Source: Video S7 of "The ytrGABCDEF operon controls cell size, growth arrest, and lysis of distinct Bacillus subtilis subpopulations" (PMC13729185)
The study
The operon encodes a transcriptional repressor (YtrA), the subunits of one or two putative ABC transporters and a small membrane protein (YtrG). Its function is unclear. The authors compare B. subtilis strains lacking or constitutively expressing all or parts of the operon, at different temperatures, by microscopy.

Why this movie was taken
It is one of a set of timelapses of the wild type and several ytr mutants. This strain, GP2646 (ΔytrGABCDEF), lacks the whole operon. Overnight cultures grown at 37°C were diluted, grown in liquid at 24°C for 4 h, re-adjusted to OD600 0.05 and spotted on a thin pad of 1.2% agarose with 10% LB, surrounded by LB. Single panel, phase contrast only, no fluorescent marker; intact cells look dark on a grey background, and cells that have lost content look paler. Filmed at 24°C, one image every 5 min for 6 h. Field of view 134.5 µm; no clock or scale bar visible in the first and last frames.

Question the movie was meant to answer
How do individual cells of this strain behave over 6 h at 24°C, and do all cells in the population behave alike?

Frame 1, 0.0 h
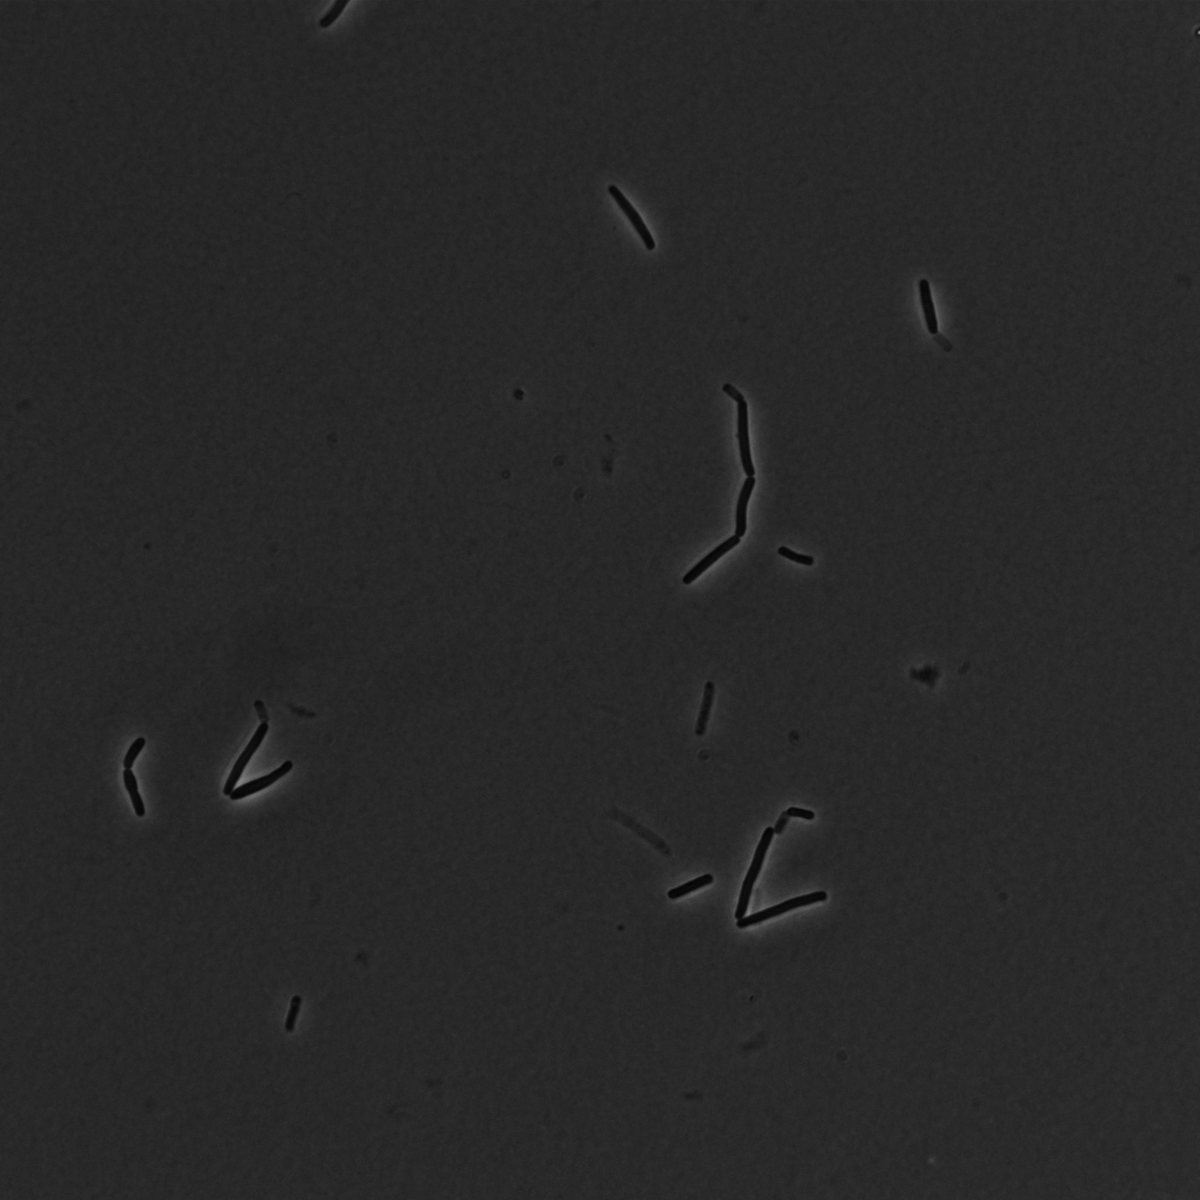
The system is a sparse population of *Bacillus subtilis* rods, each a membrane-bound cytoplasm under high turgor, held in by a thick peptidoglycan wall. To grow, a rod inserts new wall along its sides while hydrolases cut old wall; it divides by building a cross-wall, and daughters stay chained until hydrolases split that wall. If synthesis and cutting fall out of balance, or the membrane fails, the cell can lyse. In other work, cell-wall-targeting antibiotics induce the *ytr* operon, and its overexpression alters the wall. This strain lacks the repressor and the transporter proteins together, so the movie asks whether cells without them grow, stall or lyse at 24°C, and whether they do so uniformly.

The population is already mixed. Most cells are dark and so have kept dense cytoplasm; they lie singly or joined end to end, about 4 to 10 µm long, though the longest may hide septa. A few have lost content: a long pale ghost lies near an intact short rod, and a small ghost is still attached to a dark sister. Short grey cells within or at the ends of chains look partly emptied. Neighbours of shared descent therefore differ in fate, and these losses preceded filming, so their cause is open. Growth cannot be judged yet.

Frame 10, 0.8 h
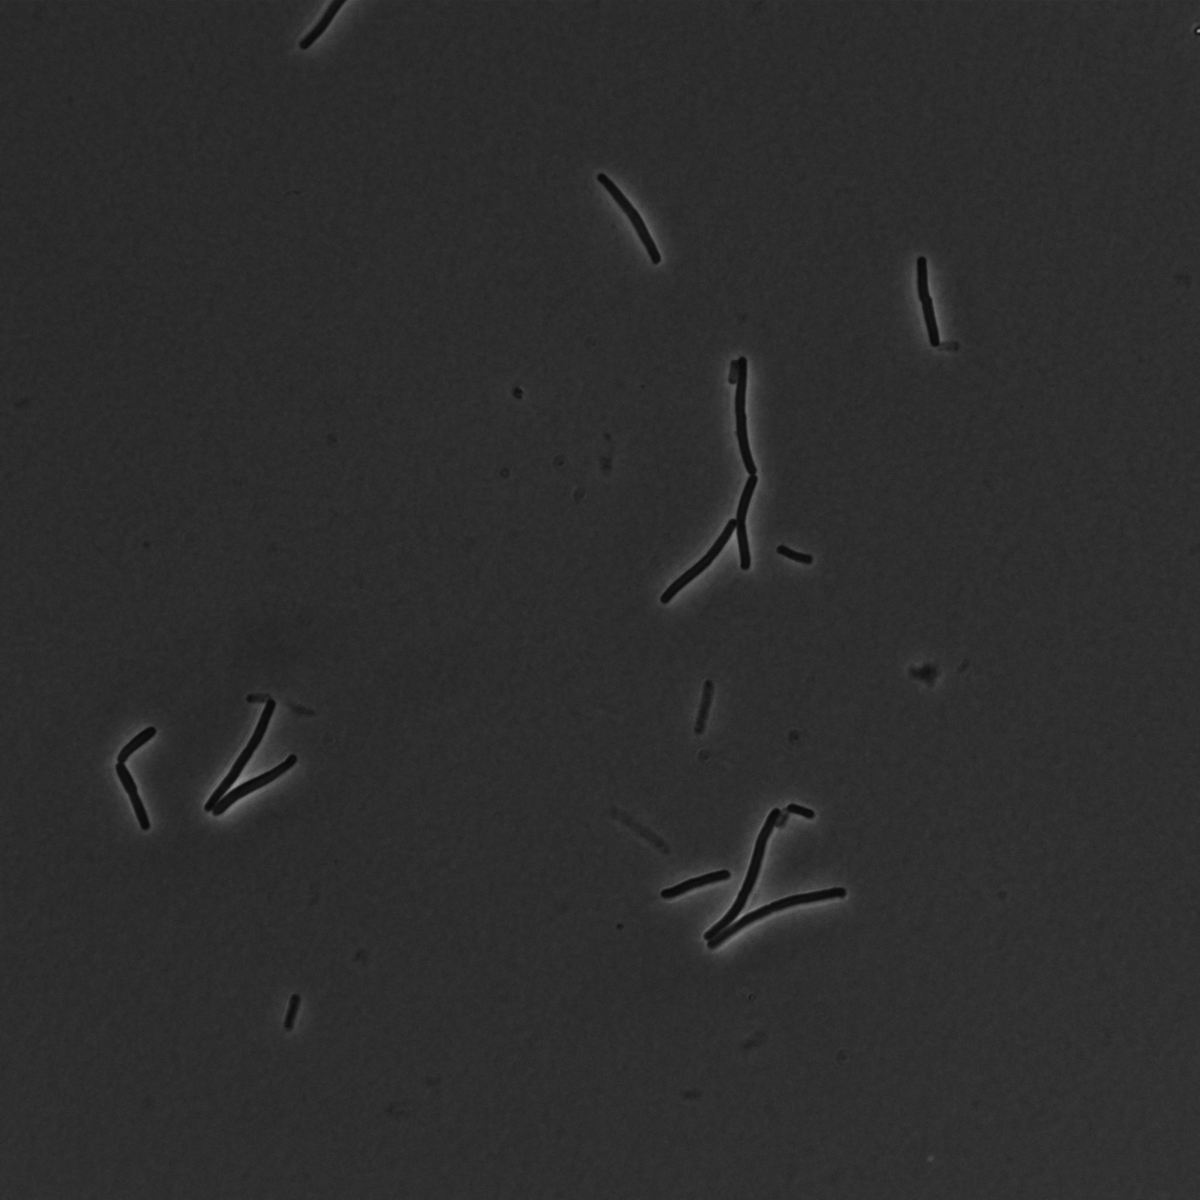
Most intact cells are growing actively: over 0.8 h, isolated rods and chain members lengthen about 1.4- to 1.6-fold at nearly constant width, as expected if wall insertion along the sides keeps pace with turgor. A rod can therefore elongate at 24°C without the operon, even when it carries a dead sister at its pole. Slight kinks in some longer rods probably mark septa. In the central chain, two neighbours have slipped past each other at their joint since about 0.5 h, so growth is pushing cells sideways as the links loosen or hinge.

A minority does not grow. Three short dark rods keep their length, so retaining dense cytoplasm does not guarantee growth; they may be dormant or damaged. The isolated grey rod also stalls and fades slightly, suggesting slow leakage. The short cell at the central chain's tip folds against its growing neighbour and now looks paler, probably through content loss. No growing rod has lysed.

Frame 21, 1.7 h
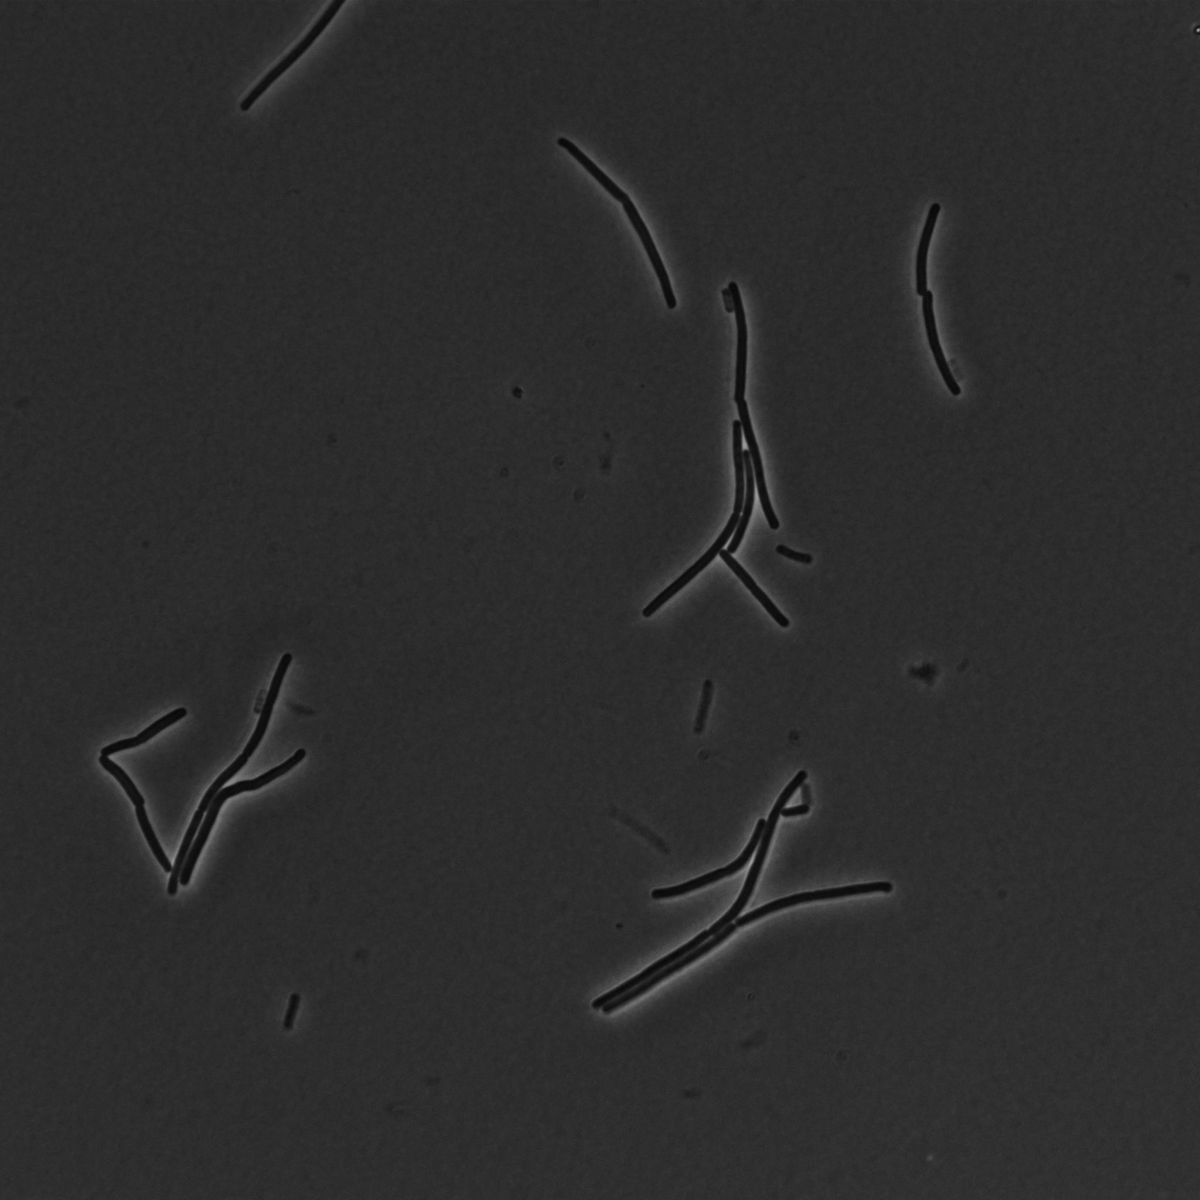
Most of the population keeps growing and dividing, and it has sped up: over about 55 min, isolated rods and chain members lengthen 1.9- to 2.4-fold at nearly constant width, so doubling takes about 45 to 60 min instead of the earlier 60 to 90 min. Cells probably first had to recover from transfer to the pad. Cell-wall synthesis and turgor control look sufficient at 24°C without the operon.

The mid-length kinks seen earlier now look like septa. The rod that carried a dead sister is now two offset daughters, and the upper isolated rod hinges sharply at its middle. Septal wall is probably being split unevenly, leaving partial links. In the clusters, daughters buckle at their joints and slide side by side, most clearly in the central chain. Growth pushing against the agarose probably drives this.

Failed cells do not recover. The growing left-hand rod extends past its dead sister, which swings alongside and pales further by about 1.1 h. The isolated grey rod and the short dark rods still do not elongate; one is only swung aside by its growing neighbour. No growing rod has lysed, so the split between growers and non-growers persists.

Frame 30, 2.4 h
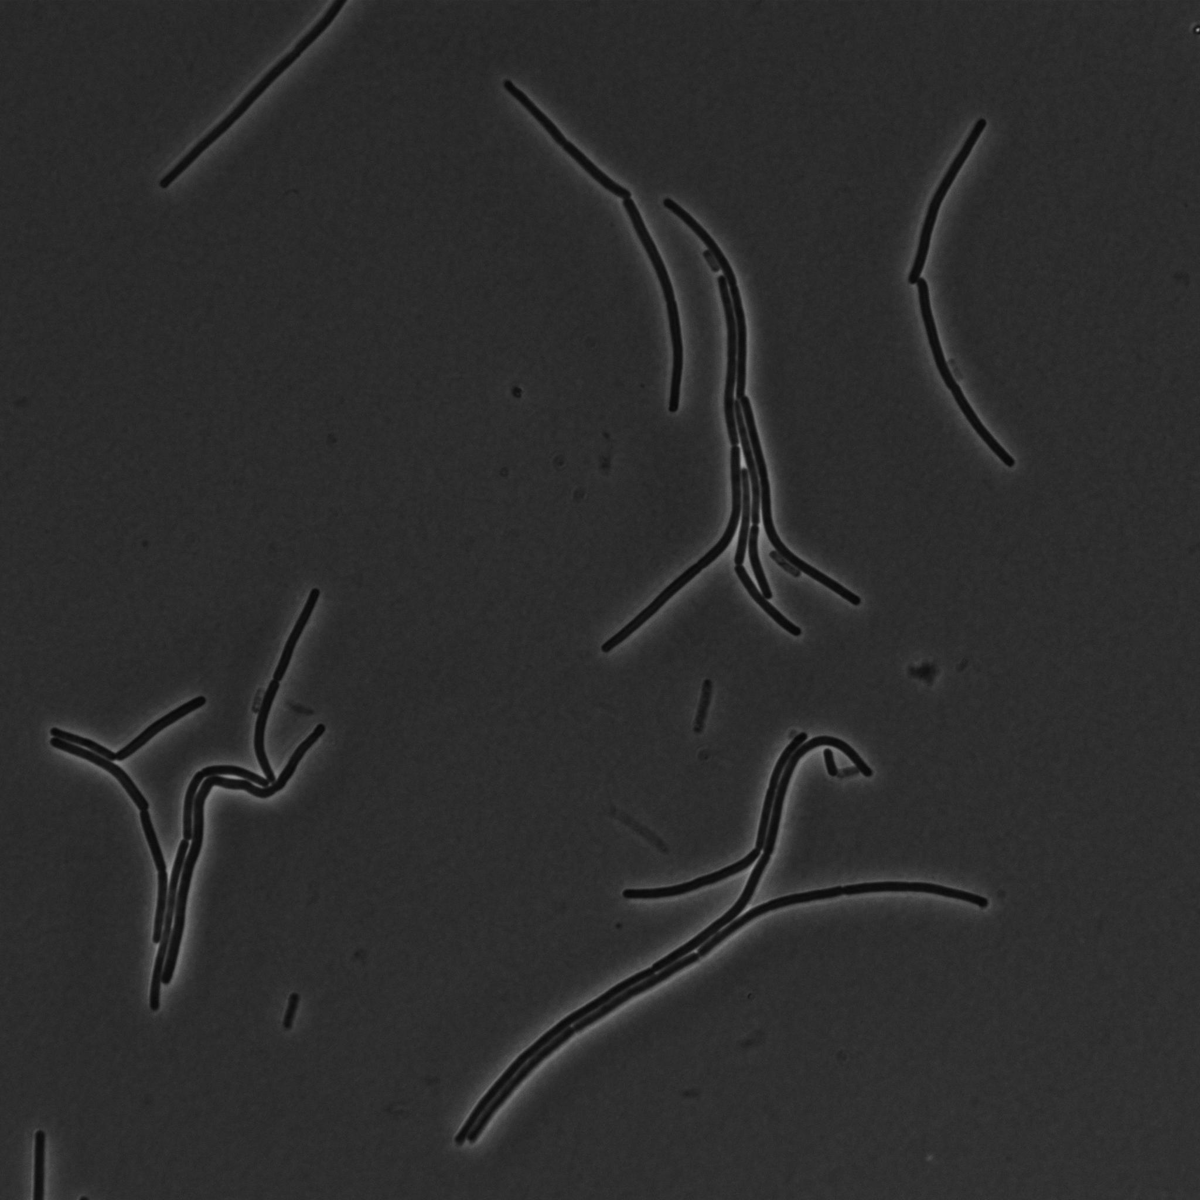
The growing cells keep up a roughly exponential programme: the two upper isolated chains nearly double in length again in about 45 min, at constant width and without losing density. Wall insertion and cutting thus still look balanced without the operon.

Because daughters remain held at their poles, elongation turns into folding. In the left cluster, a chain buckles sharply at one joint between about 2.0 and 2.3 h, and another pair folds into a hairpin, its cells lying side by side with their poles still together. Compression from growth against agarose drag and neighbours probably drives this, with incompletely cut septal wall acting as the hinge.

One short dark non-grower beside the central chain loses content abruptly. The elongating tip of its neighbour reaches it at about 1.8 h and bends it by 1.9 h, and at 2.0 h it is pale and patchy and stays so. Its membrane or wall probably failed under the push, although a cell that had not grown for 2 h may already have been weak. Other short dark rods stay dense but stalled, and the isolated grey rod does not recover. No growing cell visibly lyses.

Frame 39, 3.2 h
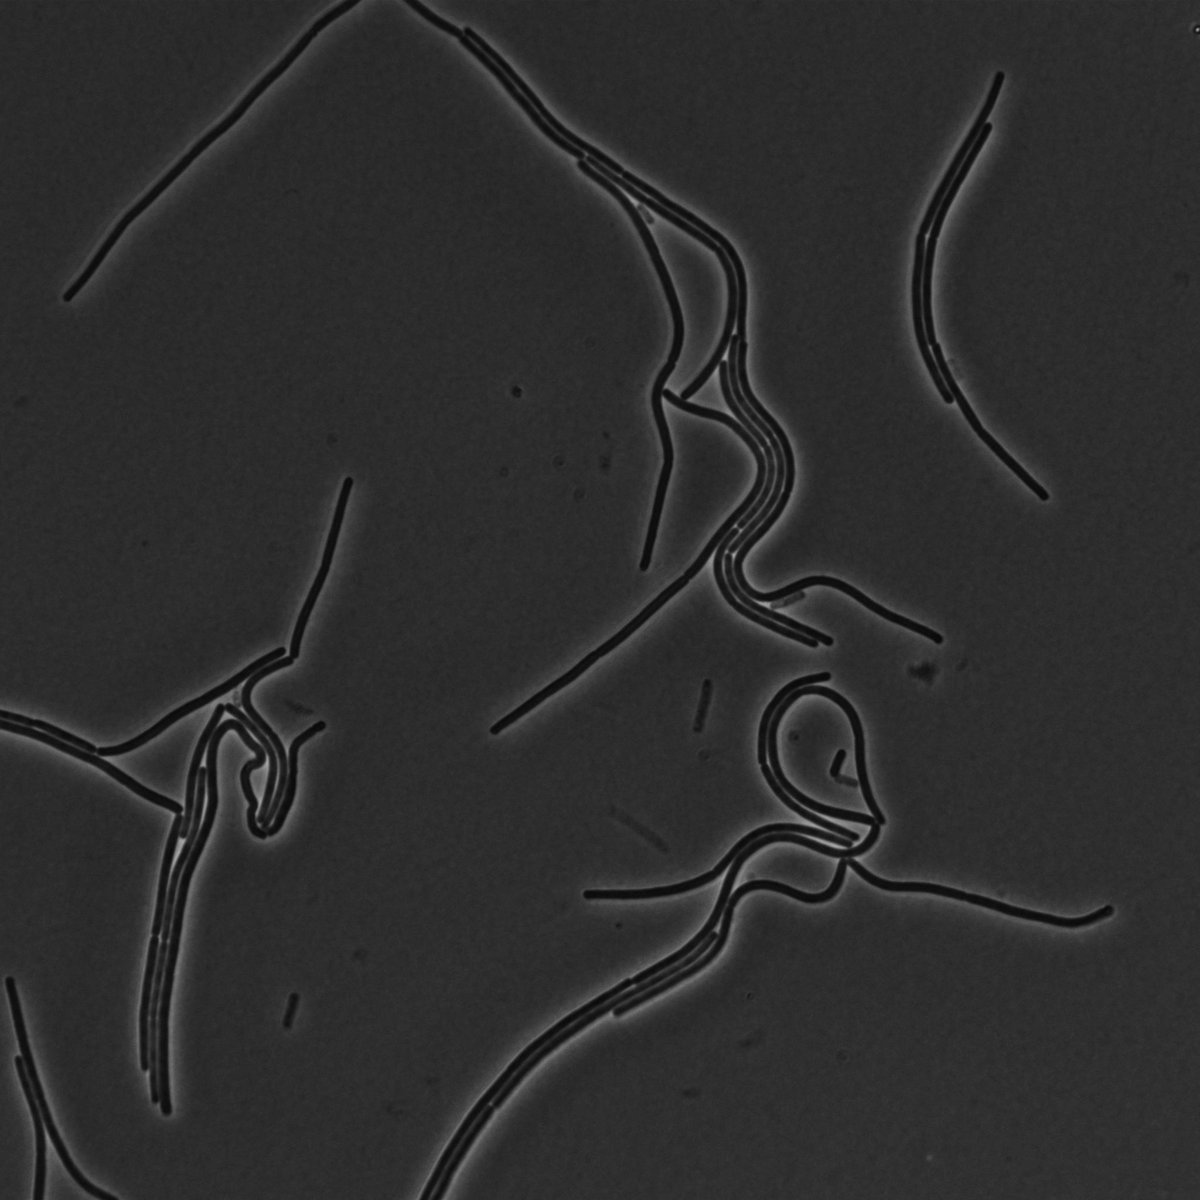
The growing cells are still elongating roughly exponentially: the right-hand pair nearly doubles its combined length in about 45 min without widening or paling. Its daughters come apart by about 2.6 h and their new poles slide far past each other. The same happens in the left cluster near 2.8 h and in the lower diagonal chain near 3.0 h. These joints were nearly straight, so septal links can be cut through without sharp bending.

Where poles stay together, growth goes into buckling. In other work, friction loads growing *B. subtilis* chains until they buckle beyond a critical length (PMC6533293), and folds here also appear abruptly. The lower hooked chain leans over at its basal joint between about 2.7 and 2.8 h, and its tip meets that fold by 3.1 h, closing a loop. The central bundle bows into an S, and one of its joints springs out near 2.9 h and bends the upper chain alongside.

In the left cluster, one strand is thrown into unusually short, tight kinks from 2.9 h but stays dark. The short dark cell inside the loop only pivots. The isolated grey rod remains stalled, and the isolated short rod, also stalled, begins to dim slightly.

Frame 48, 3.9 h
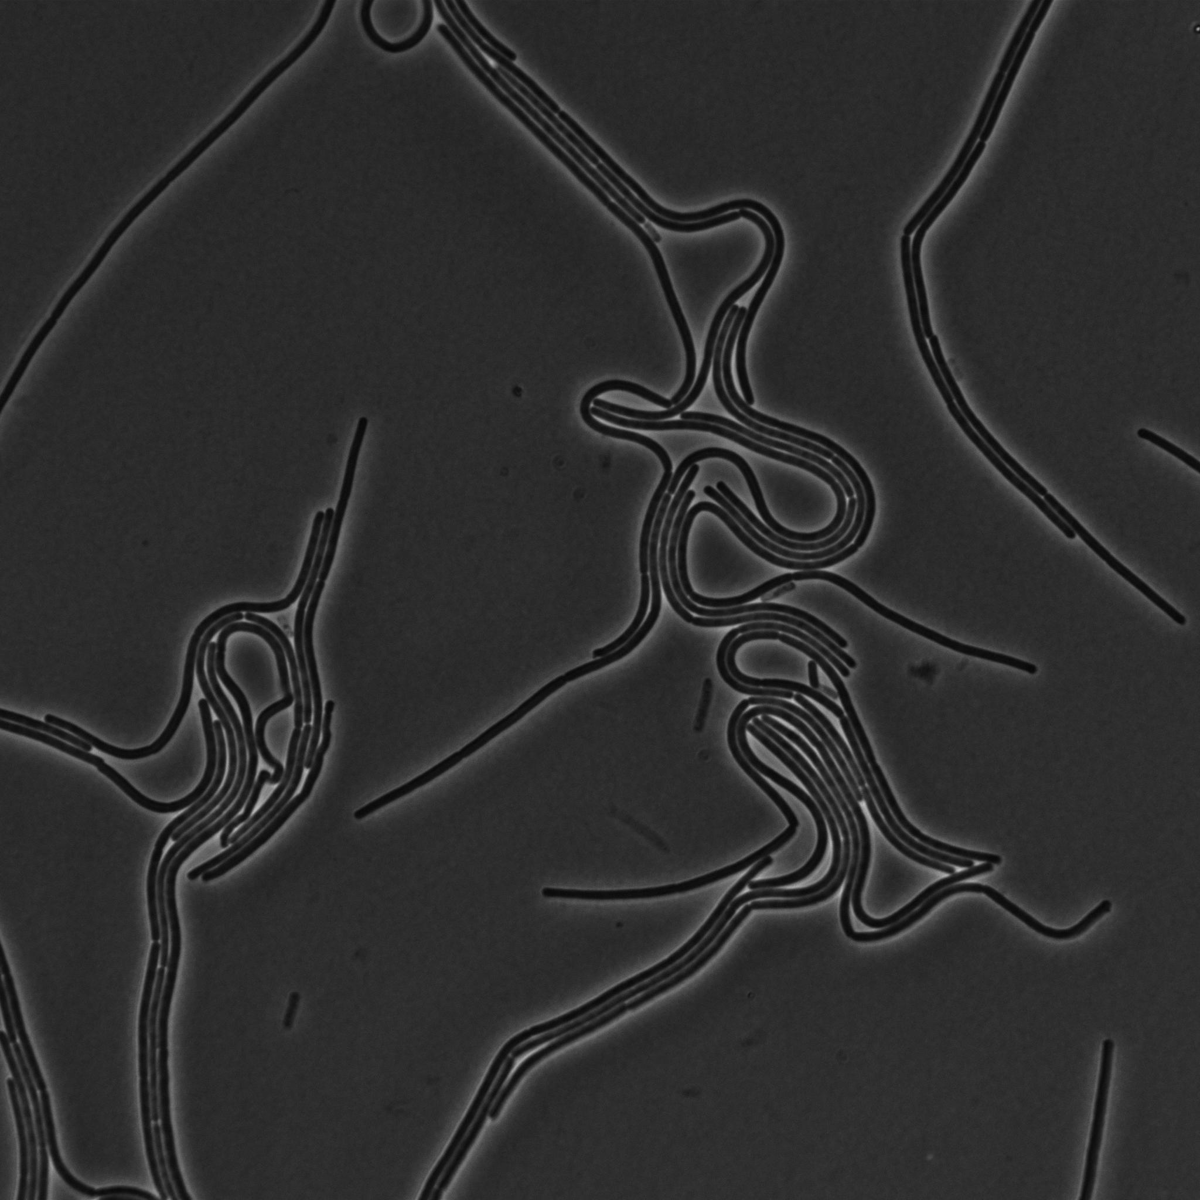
The growers keep elongating without losing density, but crowding now decides where that new length goes. In the central bundle, neighbouring poles near the lower bend slide apart from about 3.4 h and leave free ends inside the fold. More septal links have therefore probably been cut, or torn under load. The bundle still tightens into deep bends, so separated chains stay side by side, perhaps held by capillary forces or the agarose.

To its left, the hanging chain meets the diagonal chain at about 3.5 h. Its tip is deflected and grows along that neighbour, so contact aligns chains without any need for signalling.

The lower loop collapses most rapidly after about 3.5 h, as chains beneath lengthen and push up into it. The short dark cell inside is swept against its wall yet stays dark, so contact alone does not always make a stalled cell fail.

One member of the growing left cluster is in trouble. The tightly kinked strand is squeezed between its neighbours and its lower part thins to about 0.5 µm, against 0.7 to 0.8 µm in typical strands, while staying dark. It is probably losing turgor or being stretched. The isolated grey rod is unchanged, and the isolated short rod does not grow and has dimmed slightly.

